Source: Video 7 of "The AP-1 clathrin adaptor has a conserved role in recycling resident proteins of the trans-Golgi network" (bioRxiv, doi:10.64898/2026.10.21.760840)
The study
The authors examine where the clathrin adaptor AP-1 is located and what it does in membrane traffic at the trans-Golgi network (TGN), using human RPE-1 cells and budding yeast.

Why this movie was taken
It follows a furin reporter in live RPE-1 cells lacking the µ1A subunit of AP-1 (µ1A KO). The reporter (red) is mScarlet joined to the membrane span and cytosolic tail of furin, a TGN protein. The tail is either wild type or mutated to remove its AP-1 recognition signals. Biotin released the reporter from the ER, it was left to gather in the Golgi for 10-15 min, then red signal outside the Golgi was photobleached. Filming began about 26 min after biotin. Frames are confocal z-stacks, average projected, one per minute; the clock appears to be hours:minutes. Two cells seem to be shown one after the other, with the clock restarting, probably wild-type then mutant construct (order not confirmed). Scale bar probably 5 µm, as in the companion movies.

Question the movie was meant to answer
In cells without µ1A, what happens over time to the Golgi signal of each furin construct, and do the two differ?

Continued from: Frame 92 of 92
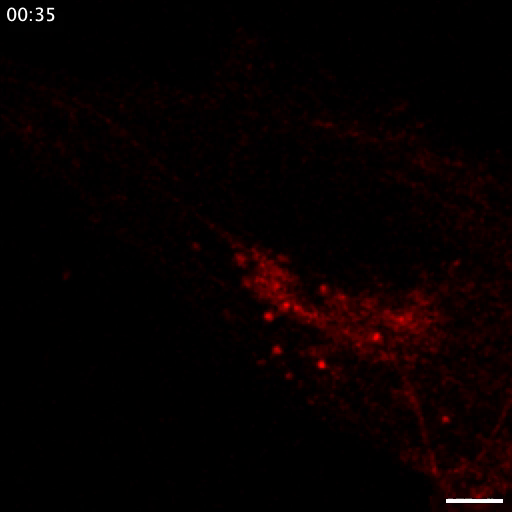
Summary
In these RPE-1 cells lacking µ1A, the Golgi passes a synchronised wave of furin reporter to the TGN, which exports it in tubules and smaller carriers, probably along microtubules. Endosomes and plasma membrane are likely destinations, though neither is marked.

The wild-type construct fills a looping ribbon at 0 min, about 26 min after biotin. The Golgi loses about a fifth of its signal by 14 min and a third by 23 min, then holds steady to 35 min while the ribbon rearranges. A tubule grows to about 16 µm by 6 min and probably detaches by 10; a free carrier then moves at about 0.15 µm/s around the probable nucleus. Reporter builds up in cytoplasmic puncta and, clearly from about 22 min, in a patch beyond the nucleus.

The mutant construct also starts in a heavily loaded ribbon. It sends out a thread at least 25 µm long at 5 min and many carriers by 19, and keeps draining to 35-40% of its start by 30 min, after which it levels off. A haze that outlines the cell edge by 35 min suggests arrival at the plasma membrane. Neither cell shows a burst of exit.

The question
Answered for these two cells. Without µ1A, both constructs leave the Golgi, and at first equally fast: each has lost about 13-14% by 7 min (wild type: frames 11, 18; mutant: 57, 64). They part after about 14 min. Wild-type furin levels off at about two-thirds of its start (frames 34, 46), while the mutant falls to 35-40% (frames 87, 92). Signal in the whole field falls by only about a tenth, so bleaching is a small part, and discounting the brightest pixels leaves the difference in place. In the companion µ1A-positive cells, the wild-type construct keeps about four-fifths of its Golgi signal at 35 min and the mutant loses about half by 9 min. Losing µ1A therefore seems to weaken retention of wild-type furin and also to slow exit of the mutant. The equal early rates fit loss of AP-1 reading of the tail; the later gap suggests another, slower way of keeping or returning wild-type furin. Each condition is one cell here, so averages over many cells are needed.

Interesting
1. Wild-type furin stops falling at about two-thirds although fine carriers still form. Exit may be balanced by retrieval from endosomes through another adaptor; µ1B is a poor candidate, since retinal pigment epithelium is reported to lack it [PMC4289864]. Sure of the plateau in this cell, unsure of cause; a pool that cannot leave would look the same. Bleach the Golgi at 30 min and watch for recovery, then deplete GGAs, epsinR or retromer.

2. Tubules recur at the same places: the wild-type crescent's lower end (4-5, 14-20, 26 and 34-35 min), the wild-type track around the nucleus (0 and 13 min) and the mutant lobe's tip (4, 8-9, 23-26 and 32-35). The TGN may have lasting exit sites beside particular microtubules. Fairly sure of recurrence, unsure of cause. Test with labelled microtubules, seconds-scale imaging and nocodazole.

3. Long tubules form without µ1A, even with the mutated tail. An AP-1-independent route may load them, or AP-1 may normally limit tubule length. Sure they form; the mechanism is a guess. Compare tubule number and length in parental, KO and rescued cells, then deplete GGAs or inhibit kinesin.

